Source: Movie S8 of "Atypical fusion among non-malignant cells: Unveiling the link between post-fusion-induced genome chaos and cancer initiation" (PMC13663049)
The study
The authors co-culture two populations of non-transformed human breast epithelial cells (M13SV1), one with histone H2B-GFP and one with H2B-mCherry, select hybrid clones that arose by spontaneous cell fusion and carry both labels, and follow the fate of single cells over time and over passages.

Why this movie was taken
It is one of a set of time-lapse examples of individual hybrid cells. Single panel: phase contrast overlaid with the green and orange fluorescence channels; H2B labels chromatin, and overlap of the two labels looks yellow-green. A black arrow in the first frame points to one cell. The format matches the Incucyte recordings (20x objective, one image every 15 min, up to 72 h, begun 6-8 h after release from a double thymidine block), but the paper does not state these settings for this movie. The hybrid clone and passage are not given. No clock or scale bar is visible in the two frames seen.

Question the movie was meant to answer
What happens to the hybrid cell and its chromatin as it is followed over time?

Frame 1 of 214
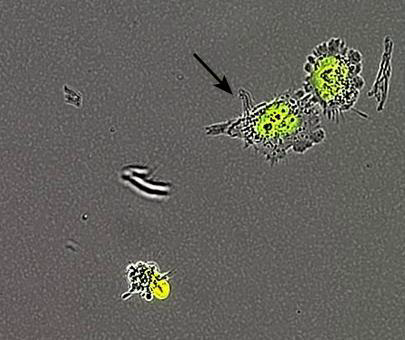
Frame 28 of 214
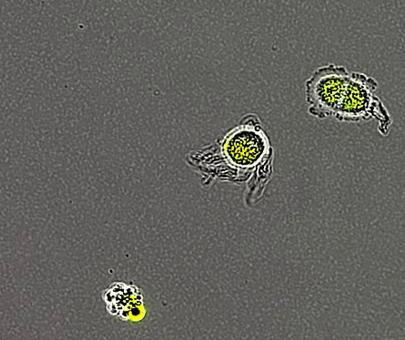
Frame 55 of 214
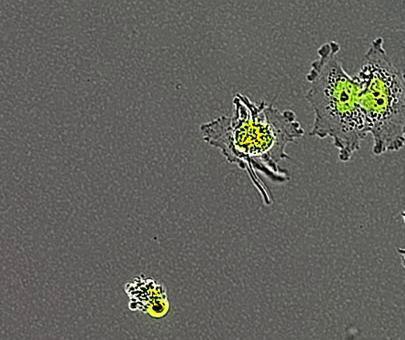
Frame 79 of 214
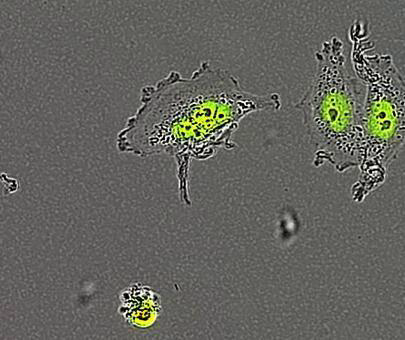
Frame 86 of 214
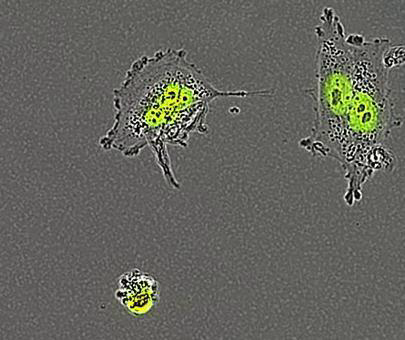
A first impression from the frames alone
The hybrid divides into several lobes, takes a chromatin-bearing lobe back in, and survives as one cell. Seen: the hybrid stays round for about 20 frames, pinches into at least three lobes at frame 34, and by frame 37 is one round body plus an H2B-positive side lobe. By frame 43 it is one cell, and a lobed H2B array later forms. Its neighbour furrows cleanly in two after about eight frames. Inference: a multipolar spindle separated the chromosomes, then every furrow regressed. This would raise ploidy in a fusion-derived cell through a second route after fusion itself. Slippage with cortical contraction remains possible because no poles are resolved.

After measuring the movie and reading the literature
Hybrid cell starts dividing, then becomes one again
One cell made by fusion of breast cells stayed in division much longer than its neighbour, briefly pinched into lobes and came back together as a single cell, an event that the paper's own movie legend already describes as endomitosis.

The tests that would prove the first reader's mechanism, labelled poles, membrane and DNA content, cannot be run on this movie. The multipolar spindle and raised ploidy are therefore untested.

What is seen, in 1 cell, is real. The arrowed hybrid stays round for about 20 frames (14-33), while its neighbour furrows in two after 7-8. At frame 34 the hybrid has three lobes, at 35-37 a rounded body and a side lobe with yellow H2B signal in the neck, and at 38 it is one cell. It spreads with a multilobed nuclear cluster. H2B spreads with the pinching and returns to one mass, but never shows the clean gap that the same rendering shows in the neighbour.

The same cell's second mitosis behaves similarly in part. After about 8 round frames it makes three bodies; the middle one is back inside the large cell by about 178-184, while a small cell remains separate. So 2 of 2 mitoses in this lineage took at least one lobe back.

Nuclear area grows 1.7-fold and display signal about 1.9-fold between the two mitoses. This must not be read as ploidy: the neighbour's two daughters together already show 1.9 times their mother's signal at frame 72, so signal does not follow DNA alone, and the hybrid is then at only 1.1. The hybrid's final nuclear area matches the neighbour's two daughters combined, which agrees with retention of both halves but proves no more.

Failed division with one cell retained is about 90% likely. Multipolar anaphase with furrow regression (about 55%) is barely preferred over slippage with cortical contraction (about 40%), which the long round phase, bright neck and absent gap favour. The three-lobed shape rests on one frame.

Of five other movies opened, one shows complete pinch-and-rejoin: Movie S9, labelled endocycle and endomitosis. Another shows only a partial version, with a small cell left apart. Three show none in the cells checked.

The source paper already names the event: this movie's legend says the hybrid 'first undergoes endomitosis and becomes multinucleated after failed mitotic division', the abstract lists cytokinesis failure, and the Introduction notes that multipolar mitosis without cytokinesis raises ploidy. Fig. 3, which counts such fates, was not available to view. The nearest other work opened describes multipolar endomitosis in live giant cancer cells (PMC9957731) and cytokinesis failure in heated cancer cells (PMC6721694). Only the transient lobed shape is extra, so interest is low.

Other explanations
1) Mitotic slippage with cortical contraction: about 40%. For: about 20 round frames against 7-8, bright H2B in the neck, no clean gap, lobed nucleus. Against: abrupt three-lobed shape; the same cell divides with several lobes after a normal round phase later. It too would keep the genome in one cell, so nuclear size does not discriminate.
2) Complete division then refusion: about 4%. Against: lobes stay joined and merge within four frames.
3) Overlapping cells or image artefact: about 1%. Against: one outline afterwards and rounding as one cell at 156.

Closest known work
Nearest: PMC13663049 (source, opened): same cell, event named in the legend. Left as new: only the transient three-lobed shape and H2B in the neck.
PMC9957731 (opened at passages): multipolar and restitution multipolar endomitosis in live-imaged ovarian giant cancer cells; same kind of event, but cancer cells with membrane, nuclear-membrane and spindle tracking and no fusion-derived clone.
PMC6721694 (opened at passages): cytokinesis failure, slippage and fusion give polyploid cells that then divide multipolarly; heat-stressed cancer cells.
PMC3208627, PMC2289843 (opened at passages): tetraploid and multipolar mitosis; passages read do not show this regression.
PMC11090133, PMC4891019 (abstracts only): late cytokinetic regression in hepatocytes; regression after chrysotile.

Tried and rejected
H2B peak counts per frame: too noisy. Raw G-B map: replaced by one masking clipped pixels. Integrated signal as a ploidy measure: rejected, since it does not halve when the neighbour divides. MOESM18 arrowed cell: its side lobe is a separate pale object arriving from outside. MOESM6 upper cell: its two daughters stay separate to frame 116. MOESM16 as a full repeat: rejected, a small cell stays apart.

